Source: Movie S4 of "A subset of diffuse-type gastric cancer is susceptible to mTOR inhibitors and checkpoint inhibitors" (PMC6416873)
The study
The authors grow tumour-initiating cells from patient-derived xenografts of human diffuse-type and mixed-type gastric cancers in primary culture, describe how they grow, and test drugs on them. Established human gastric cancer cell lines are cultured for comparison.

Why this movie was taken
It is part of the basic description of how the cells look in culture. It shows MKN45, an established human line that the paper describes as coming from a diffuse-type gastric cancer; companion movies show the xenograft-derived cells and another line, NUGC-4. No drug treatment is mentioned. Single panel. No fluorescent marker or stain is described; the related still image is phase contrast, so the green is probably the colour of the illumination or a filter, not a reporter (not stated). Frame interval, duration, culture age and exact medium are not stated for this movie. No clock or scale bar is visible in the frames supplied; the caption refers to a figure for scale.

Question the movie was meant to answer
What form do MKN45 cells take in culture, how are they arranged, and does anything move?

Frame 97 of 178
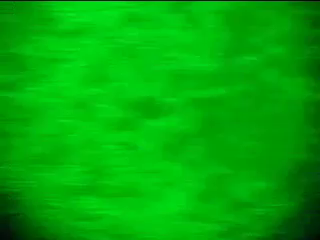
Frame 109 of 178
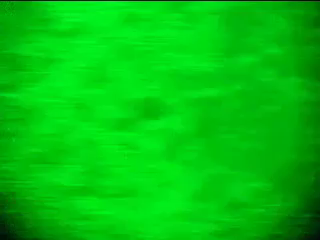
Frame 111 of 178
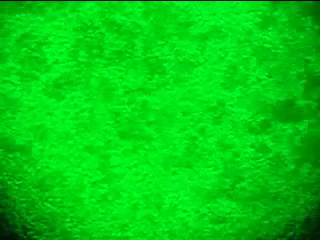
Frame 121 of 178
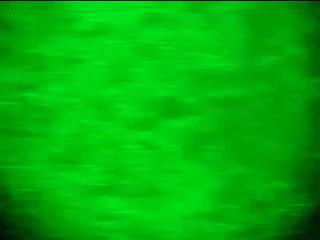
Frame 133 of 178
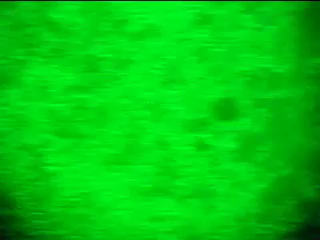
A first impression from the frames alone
A sheet of MKN45 cells sways and recoils as one piece while isolated neighbours hold still. Seen: after stops the free part of the sheet moves back and forth together, by about half a cell width or more at 99-105 and 123-130. It settles in its original place without visible tearing, while nearby single cells barely move. Known: in other work MKN45 has a mutated E-cadherin and poor calcium-dependent aggregation. Inference: the cells are bonded to one another more strongly than they grip the dish here, through other cadherins, residual E-cadherin, matrix, mucin or entanglement. Companion-movie captions call such growth kelp-like, so the form itself may be recognised; the source of the cohesion is not explained.

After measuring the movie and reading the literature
Shaken gastric cancer sheet sways like seaweed
In one dish of MKN45 gastric cancer cells, part of a dense carpet swung back and forth as an elastic flap by about half a cell width or more after the strongest sways (4 of 7 stops in which its edge was in view), while most small objects on the bare ground beside it stayed put; the authors already call this loose growth 'kelp-like'.

First, what could not be tested: there is no side view, no frame rate, no standard jolt and no adhesion perturbation, so neither lift-off from the plastic nor the bonding molecule can be judged. One result also went against a simple flow account. At frames 12-17 bright specks swung about as far as at 77-84 (7.2 and 6.8 px), yet the sheet moved only 0.2 px against 0.9-1.0 px.

The observation itself holds. In this single dish the carpet behind the blunt corner swayed clearly after 4 of 7 stops in which the corner was in view, weakly after 2 and not after 1. In the window the first reader named, 55 of 59 sheet patches at frames 99-107 and 58 of 64 at 123-130 moved more than 2 px, with medians of 4.7 and 4.6. Only 1 of 57 and 3 of 48 bare-ground objects did. The neighbours are not perfectly still: 8 of 57 and 7 of 48 exceeded 1 px. The sway is in phase (median tile r=0.99), decays within about eight frames, and repeats its waveform (r=0.96). Kymographs show sharp edges reversing beside straight, still ones. Drift, rolling shutter and refraction do not fit.

'As one piece' needs narrowing. Amplitude is greatest near the free notch and fades toward the lower left; the dense lower carpet and the chain stay put. It is a flap continuous with anchored carpet, so return to place is expected. The jolt is the operator's. Specks over the bare ground swing with the sheet in all four stops tested (r=0.67-0.89), which favours sloshing medium, at about 65%, over the flap's own inertia. An upper layer sliding on an attached one is also possible.

Of four companion movies, local sway is clear in HGC-3, weak in HGC-18 and HGC-20, and nearly absent in NUGC-4. With one dish each and uneven jolts, no comparison of lines is made.

The paper names these 'kelp-like structures' and places the cells forming them in the easily-detached fraction. That fraction is PD-L1-enriched in MKN45 (Fig. S21) and HGC-20 (Fig. 7c). It does not measure recoil. The nearest outside work describes MKN45 as loosely adherent, with poor cell-cell contact and no calcium-dependent aggregation. Loose grip is therefore expected and cohesion mildly surprising, but crowding, matrix, mucus or N-cadherin (present in MKN45) could supply it.

What is new is small: a measured recoil of one flap. That cells bind each other more strongly than the dish is a local inference, and its cause is untested.

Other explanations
(1) Stage settling, drift, rolling shutter: same-row objects stay at a median 0.5-0.6 px while sheet patches move 4.6-4.7 px; <3%. (2) Refraction by a moving meniscus: adjacent objects and the dense lower carpet do not shift with the sheet; <5%. (3) Compression or blur artefact: sharp edges reverse, waveform repeats at r=0.96, same sheet still at 12-17; <5%. (4) An upper layer sliding over an attached layer instead of the whole thickness moving: untested at 320x240, about 25%; it would still be loose and cohesive but would change what is being gripped. (5) Flap inertia rather than fluid drag: about 30%; the 12-17 result leaves it open. (6) Sheet loosened by the first jolts, which would explain still at 12 and swaying from 31: not excluded, but stops 77 and 146 are weak again, so not progressive; about 15%. (7) Active contraction: alternates between frames and follows jolts; <1%. (8) Cohesion by entanglement, DNA or mucus rather than junctions: open.

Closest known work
Nearest: PMC6416873 (source, opened): same movie, named kelp-like, with a cohesive-looking, easily-detached MKN45 fraction; it gives no motion analysis. Left as new: only the measured in-phase sway and recoil of one flap against fixed neighbours in one dish. PMC2362351 (opened in passages): MKN45 is a 'loosely adherent monolayer with spindle-shaped cells exhibiting poor cell-cell contact', no calcium-dependent aggregation, aberrant E-cadherin band but linear membrane staining; loose grip is the same, coherent sheet differs, in another culture setting. PMC9313246 (opened in passages): MKN45 expresses N-cadherin; blocking reduces gastric cancer cell adhesion to enteric nervous system cultures; self-cohesion not tested. PMC5931581 (opened in passages): dispase-released HCT-116 sheets stay whole and curl under orbital shaking; same mechanics, different tumour and enzymatic release. PMC7289836: search listing only (cell sheets detached by ultrasonic vibration).

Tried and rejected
Whole-frame registration mixes stage and sheet and was replaced by local tiles. 'Every stop gives sway' rejected: 4 of 7 clear, 2 weak, 1 none. 'All neighbours hold still' narrowed: 8 of 57 and 7 of 48 objects exceed 1 px; some of these may be specks, loosely tethered cells or small-template error, not separated. 'Whole carpet loose' rejected: lower carpet and chain fixed. 'Sway scales simply with speck swing' not upheld: equal speck swing at 12-17 and 77-84, unequal sheet motion. Progressive loosening rejected as a trend, not as an effect of the first jolts. No frame rate, so no frequency, stiffness or damping; aliasing possible. Zero net shift cannot be proved because each stop is referenced to its own end. Two literature searches for kelp-like structures found no other paper using the term for cancer cells.

